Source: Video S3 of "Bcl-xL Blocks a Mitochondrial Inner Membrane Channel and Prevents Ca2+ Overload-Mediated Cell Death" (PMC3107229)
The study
The authors expose human neuroblastoma SH-SY5Y cells to the calcium ionophore ionomycin to overload them with calcium, and test what the protein Bcl-xL does to mitochondria and cell survival, comparing Bcl-xL over-expressing cells with empty-vector controls (SH-SY5Y/Neo).

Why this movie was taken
It is the control (SH-SY5Y/Neo) recording in the calcein assay of mitochondrial inner membrane permeability; a companion movie shows Bcl-xL cells. Ionomycin is 2 µM. Green is calcein fluorescence (excitation 485 nm, emission 530 nm). Calcein is trapped throughout the cell, but a quencher (cobalt in the Results; the Methods print calcium) suppresses it outside the mitochondrial matrix, so the signal labels mitochondria and serves as a readout of inner membrane integrity. Single panel, widefield epifluorescence, 100x oil objective; the Methods describe 10 z-planes per time point. Frames every 20 s; the caption says over 30 min, but the file has 60 frames, so the exact span and moment of ionomycin addition are unsure. No clock or scale bar.

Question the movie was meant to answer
Does mitochondrial calcein fluorescence change in control cells exposed to ionomycin, and if so when, and is it alike in all mitochondria?

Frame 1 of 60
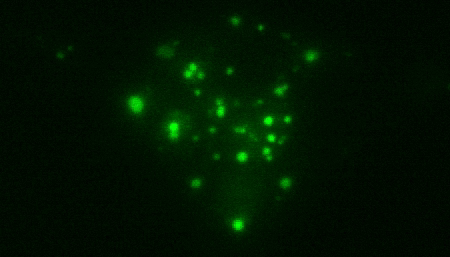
Control neuroblastoma mitochondria are holding calcein behind an inner membrane that still looks closed to it: about forty-five discrete bodies shine, many of them faint, while the cytosol around them stays almost dark, as expected if cobalt quenches the dye everywhere it can reach. The inner membrane is normally tight enough to support the proton gradient that drives ATP synthesis, and that same tightness keeps cobalt out of the matrix and calcein in. Ionomycin carries calcium across the plasma membrane and internal membranes, and energised mitochondria also take it up through the uniporter. In many cells, matrix overload opens the permeability transition pore, which would let calcein out and cobalt in, so a mitochondrion's signal would fall. These cells carry only the empty vector, so they show the response without extra Bcl-xL.

The mitochondria, probably mostly of one cell, already differ: a few are large and bright, others small and faint, which may reflect dye load, matrix volume, clustering or depth of focus. They appear as separate rounded bodies, whereas the study's companion recording of a control cell stained for membrane potential shows a dense network of tubules. Calcium may already have fragmented them, if ionomycin is present, or only some mitochondria may retain visible dye; some spots could also be calcein trapped in lysosomes. One frame cannot separate these, so each body's later brightness is the test.

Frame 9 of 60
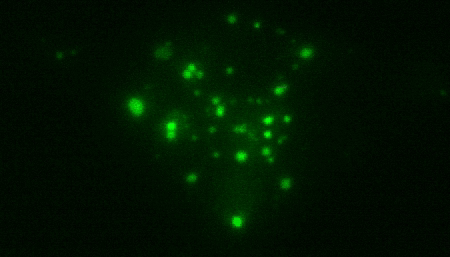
Over these first 160 seconds or so, the mitochondria keep their calcein, so their inner membranes give no sign of widespread opening to the dye or to cobalt. Nearly every bright body present at the start can still be found at similar brightness, and the cytosol between them stays dark. A few small ones look slightly fainter, and a faint pair becomes easier to see among the central group, but changes this small could come from movement in depth. Either ionomycin has not yet been added, or the matrix is still buffering the calcium, for instance as calcium phosphate; the movie cannot say which.

The organelles do shift position independently: several near the cell's edge move noticeably while central neighbours barely move, and one closely paired couple separates slightly. That rules out simple stage drift and suggests short-range motor transport, cytoskeletal jostling or slight cell shape change. The steady signal also argues against strong bleaching so far, which makes a later abrupt loss easier to interpret.

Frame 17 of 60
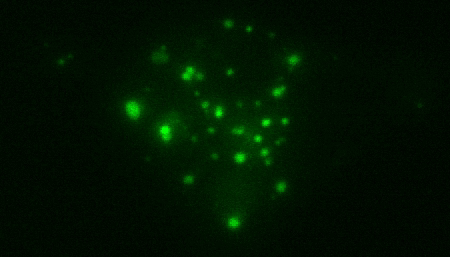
The mitochondria still hold their calcein about five minutes in, so their inner membranes show no sign of opening. Almost every body can be followed across the interval, and the slight dimming of a few is no larger than focus changes could produce.

What changes is the cell around them. The outlying mitochondria on the upper right creep steadily toward the main group, and the isolated one far beyond that edge moves farthest, while the mitochondria at the core and the opposite lower edge shift much less. This shared, mostly inward direction favours local retraction of the cell margin or a process over the independent jostling I emphasised earlier, though dynein-driven transport could contribute. A calcium rise could drive retraction through actomyosin contraction or cytoskeletal breakdown, but the outline is invisible, so this remains a guess.

Inside, one small mitochondrion moves away from its partner while a bright pair closes up until its members overlap. These look like rearrangements, since neither pair loses or gains obvious signal.

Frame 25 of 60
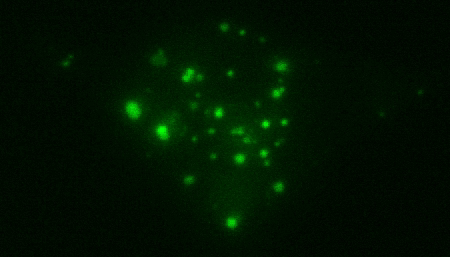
Most mitochondria still hold their calcein by about eight minutes, but a few now lose it gradually and singly. In the central group, a mitochondrion that began as one of the brighter ones drifts toward a neighbouring pair while its signal falls to about a third of its value five minutes earlier, and it looks smeared over the last minute. Another, nearer the cell's left side, fades progressively as it moves outward, and a faint one between them disappears. Adjacent bodies stay bright, so general bleaching is unlikely. A slow, unsynchronised leak of the inner membrane would fit, without requiring a full pore opening, but both clear faders also move, so departure from focus remains possible.

The periphery keeps drawing inward. The far right mitochondrion travels steadily toward the cell body, and a second enters behind it, heading the same way, while the upper mitochondria and the far left pair also move in, more slowly. Inward motion from several sides strengthens the retraction idea. The two in single file probably lie in a neurite, carried by its shortening or by dynein.

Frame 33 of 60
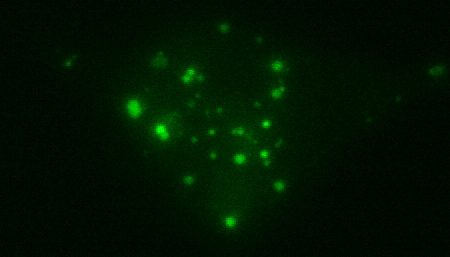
Individual mitochondria now lose their calcein abruptly, one here and one there, which is the first strong sign of inner membrane permeabilisation. At ten minutes, an isolated mitochondrion in the upper centre vanishes between consecutive 20-second frames. In the next interval the bright central one and another at the right edge disappear, and one near the top follows 20 seconds later. The dim spot left near the central one lies slightly to its side and stays steady, so it is probably a separate neighbour rather than a remnant. Those lost had shown no comparable collapse beforehand, and their neighbours keep their signal, so bleaching, drift or focus explains this poorly.

All-or-none loss suits permeability transition: the pore passes solutes up to about 1.5 kDa, so calcein can leave and cobalt enter. Each organelle probably crosses its own threshold, set by calcium load, oxidative stress or membrane potential. Light-induced membrane rupture remains possible. An ionophore could also carry cobalt into the matrix, as proposed for A23187 in heart cells, although ionomycin did not dim calcein there [PMC5487341]; such entry would probably be gradual.

The leading mitochondrion beyond the right edge slows almost to a stop at about nine minutes, just before these losses, and the upper ones also stop drawing in. Calcium-dependent arrest of transport, known in neurons [PMC4211407], would fit, as would reaching the cell body. The one behind it still moves inward, and a larger body enters after it.

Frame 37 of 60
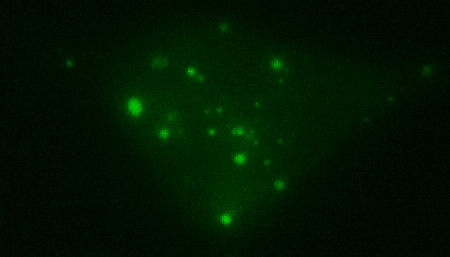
Permeabilisation is accelerating: over about 80 seconds roughly fourteen mitochondria lose their calcein, about ten of them clearly, most between consecutive frames and a few in two steps. The losses are scattered across the cell, not swept along as a wave. Four times, one member of a touching cluster goes dark while a partner stays lit at least one frame longer: in the right-central group, the bright left pair, the upper-left trio and a pair on the right side. Those neighbours must have separate matrices, and each probably reaches its own pore-opening threshold despite sharing a cytosol. The largest left body and several other bright ones persist; bigger matrices may buffer more calcium, but bright mitochondria also fail, so size alone does not protect.

The diffuse cytosolic signal rises meanwhile, plausibly from released calcein that cobalt quenches incompletely. The whole cell's signal rises too, so the dye is not simply changing place: it may have been self-quenched while concentrated in the matrix, or the cobalt quench may be weakening or the cell thickening. The diffuse signal now reveals a cell body tapering toward the right, where the far mitochondria lie along its edge. The leading one has nearly stopped, while the two behind it still creep inward, which supports their being in a process, whether it is retracting or carrying them.

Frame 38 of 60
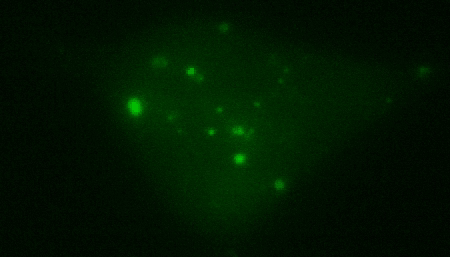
Mitochondrial permeabilisation now comes as a burst: about nine of roughly thirty visible mitochondria lose their calcein within one 20-second interval, compared with about fourteen over the previous 80 seconds. Four were conspicuous, at the upper right, left-centre, far left and bottom of the cell; the others were small, several near the centre and one the leading mitochondrion in the right-hand process. The survivors keep their positions and most keep their brightness, so a focus jump or bleaching fits poorly.

The losses span the cell, process included, with intact mitochondria between them, so no travelling front is evident at this frame rate. Many organelles may simply be reaching similar thresholds together, or a shared stress may be pushing them over: calcium or reactive oxygen released by opened mitochondria, or falling ATP. The movie cannot distinguish these. The largest left mitochondrion still holds out, while the central pair becomes more diffuse and may be starting to leak.

The cytosol brightens further across the cell body, in step with these losses, which strengthens the case for released calcein escaping complete quenching.

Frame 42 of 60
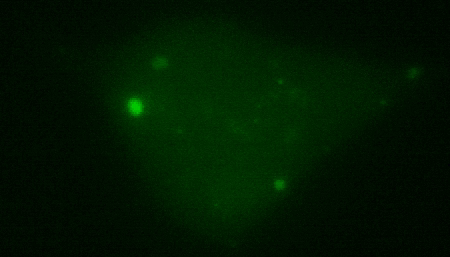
The burst of permeabilisation is running out because few intact mitochondria remain in the cell's interior. About six more lose their calcein in the first 20 seconds, including the bright one below the centre and the topmost one. About four follow in the next interval, then the two central mitochondria go one after the other. The upper-left partners likewise fail 20 seconds apart, again showing separate thresholds. I suggested the central pair was leaking, but it sharpened into two distinct bodies before each vanished, so its blur was more likely movement or focus.

The diffuse signal rises slightly and then levels off as losses dwindle, as expected if released calcein is its source. Two hazy patches begin to show right of centre, where nothing discrete was visible before, perhaps organelles or thicker cytosol receiving the freed dye.

The survivors lie mainly toward the margins: the large left body, now rounder, a dim one above it, one on the lower edge, and the two still creeping inward along the process; a small one remains right of centre. They may carry less calcium or buffer it better; alternatively, some may be lysosomes holding calcein, which would not undergo permeability transition.

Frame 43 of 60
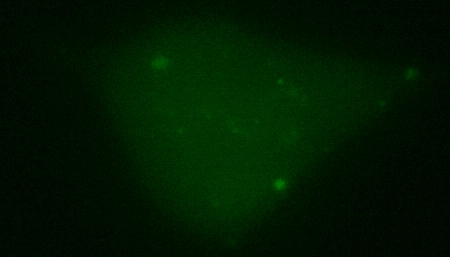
The largest and brightest mitochondrion, the left-hand holdout, has now permeabilised too: it was still full of calcein just before 14 minutes, and one 20-second interval later no remnant is left at its site. A big matrix may have delayed its opening by buffering more calcium, but did not prevent it. Its one-step loss resembles the others and suggests one continuous compartment. Sudden rupture of a calcein-filled lysosome would look much the same, so that alternative is not excluded.

The cytosol brightens again in the same interval, right across the cell body and out to the left margin, after nearly levelling off. This step coinciding with the loss of one large store supports released calcein as its source. The whole cell gains several times more signal than this body showed, so its dye was probably self-quenched by crowding and brightened on dilution, rather than being quenched by cobalt as it escaped. A dye this small should diffuse through a cell within seconds, so an even rise rather than a local cloud is expected.

The dim upper-left body, the one on the lower edge and the two in the process keep their signal, so each still appears closed, independently of this neighbour.

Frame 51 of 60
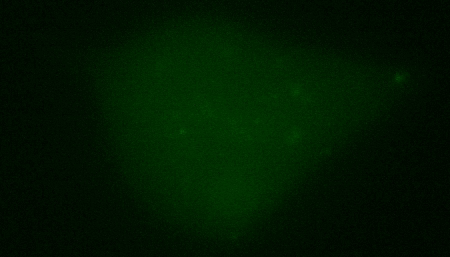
Permeabilisation is now nearly complete: of the four late survivors near the margins, only the outermost mitochondrion in the process keeps its calcein at about 16.7 minutes, and it has grown dimmer. The bright one on the lower edge and the smaller one in the process are lost in the same 20-second interval, by about 14.7 minutes, though they lie far apart. The dim upper-left body dims slightly, then disappears by about 15.3 minutes, along with a small one right of centre. Their abrupt failure resembles that of the earlier bodies; position or calcium load may have delayed opening.

The last one still creeps inward, so retraction or transport continues after most mitochondria have opened, perhaps fuelled by glycolytic ATP. One small body left of the centre stays distinct and steady. The two hazy patches right of centre have become brighter since dye filled the cytosol, so they are not leftover matrix signal; they may be compartments that gained freed calcein, or locally thicker cytosol.

The cytosolic signal no longer rises and dims slightly over the cell body, as expected once few stores remain. The cell keeps its dye, so the plasma membrane shows no sign of gross rupture, but its left margin has begun to spread outward, perhaps through swelling or rounding.

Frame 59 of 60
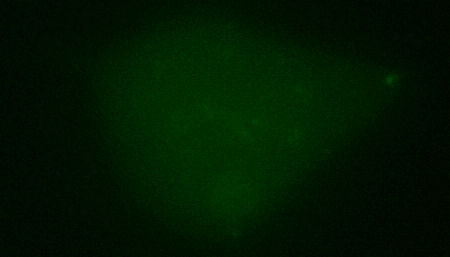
Permeabilisation has all but run its course: the small body left of the cell centre holds its calcein until nearly 18 minutes and then disappears within 20 seconds, with the same abruptness as earlier losses. It was steady until then, as expected of a late-opening mitochondrion. Of the two hazy patches right of centre, the upper one fades while the lower one changes little, so the upper could be losing dye or leaving focus; the other faint spots only flicker.

The outermost mitochondrion in the process still retains calcein at about 19 minutes and keeps creeping inward, so its inner membrane appears closed. Its distance from the cell body may mean a lower calcium load, but another mitochondrion in that process opened in the main burst, so the process itself does not protect. It could also be a lysosome.

The cytosol dims only slightly, so the plasma membrane is still retaining dye. The outline has changed a little: the tip of the process draws in with its last mitochondrion, while the left margin has spread outward, consistent with process retraction and rounding or swelling of the cell body. Mitochondrial opening therefore precedes any visible cell lysis here; whether the cell later dies is not shown.

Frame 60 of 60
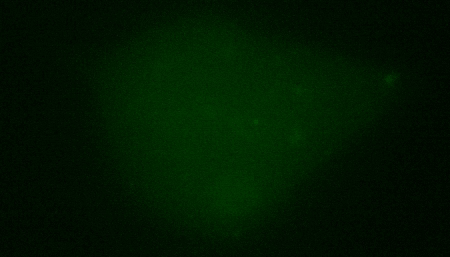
The system has reached a plateau: over the last 20 seconds, to about 19.7 minutes, no mitochondrion loses its calcein abruptly. The outermost body in the process looks dimmer and more spread out but is still there. Its earlier neighbours vanished in one step, and its own brightness has fluctuated, so this is no clear opening; slow leakage or focus could explain it. The small central spot and the two hazy patches also persist, so they are not visibly emptying now. The cytosol keeps its dye, so the plasma membrane still shows no gross rupture.

Across the movie, most control mitochondria held calcein for some ten minutes, apart from a few that faded gradually, then failed individually, mostly between about 10 and 15 minutes and up to nine in one interval. That fits calcium-driven permeability transition with an individual threshold for each organelle. Without a pore inhibitor such as cyclosporin A, a no-ionomycin control, a mitochondrial marker or the time of addition, the pore, the organelle's identity and the true delay remain inferred.

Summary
The mitochondria trap calcein behind their inner membranes while cobalt, according to the Results, quenches it elsewhere, so each body's brightness reports whether its own membrane is closed. By frame timing, nearly all of some forty-five bodies held their dye for about ten minutes, with a few gradual fadings before then, including one of the brighter central ones. From about 10 minutes, individual mitochondria emptied abruptly, most within one 20-second interval. Losses accelerated to a burst near 12.3 minutes, about nine in one interval, then dwindled; the largest mitochondrion failed by 14 minutes, the last four but one at the margins between 14.7 and 15.3, and one interior body near 18. The cytosol brightened as mitochondria emptied, probably with released calcein, then dimmed slightly. Most peripheral mitochondria drew inward early and stalled by about nine minutes; those in the right-hand process kept coming. The cell kept its dye to 19.7 minutes while the process tip drew in and the left margin spread. Known calcium-driven permeability transition explains this best: matrix overload opens a pore, and each organelle probably crosses its own threshold.

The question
Yes, mitochondrial calcein falls in this control cell, and not alike in all mitochondria; that is clear. Frames 1 to 30 show retention with slow fading of a few, 31 to 43 show most losses, and 44 to 60 nearly complete loss, with one body in the process still lit, though dimmer. Neighbours fail separately while others keep their signal, so bleaching or focus cannot explain the main result. The cause is only partly answered. The addition time is unknown, so the delay after ionomycin is too; if the recording really lasted 30 minutes, all times stretch by about half. One cell, without a pore inhibitor or an ionomycin-free control, cannot prove permeability transition. In heart cells, an ionophore was thought to dim matrix calcein by carrying cobalt, although ionomycin there did not dim it [PMC5487341]. The bodies are also rounder and sparser than the tubular network in the companion control recording of membrane potential, so lysosomes are not excluded. The companion Bcl-xL cell still has many bright bodies at its end, but one cell each cannot establish protection.

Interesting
First, touching mitochondria empty separately, yet losses bunch near 12.3 minutes. Neither position in the cell nor a neighbour's timing predicts when a body fails, so a front or spread from neighbour to neighbour is unlikely at this frame rate; a cell-wide stress or similar thresholds fits better. I am confident of the separate losses, unsure of the shared trigger. Faster imaging with matrix calcium and superoxide sensors, with cyclosporin A or antioxidants, could test it.

Second, the cell's total signal rises by over 40 percent as bodies empty, and the diffuse gain is about three times the body signal lost, with a matching step when the largest fails. Released dye probably brightens by dilution from a self-quenched store and outruns the cobalt; weaker quench, cell thickening or uncalibrated display scaling could contribute. I am sure of the rise, moderately of its cause. More cobalt, a cobalt-insensitive cytosolic dye and a lysosome marker would test this.

Third, in the companion control cell membrane potential falls by about half within four minutes of its recording, in a broadly even decline, whereas calcein here leaves at 10 to 15 minutes, organelle by organelle. Depolarisation may therefore precede large-pore opening. They are different cells with uncertain addition times, so I am unsure; imaging both dyes in one cell would decide it.

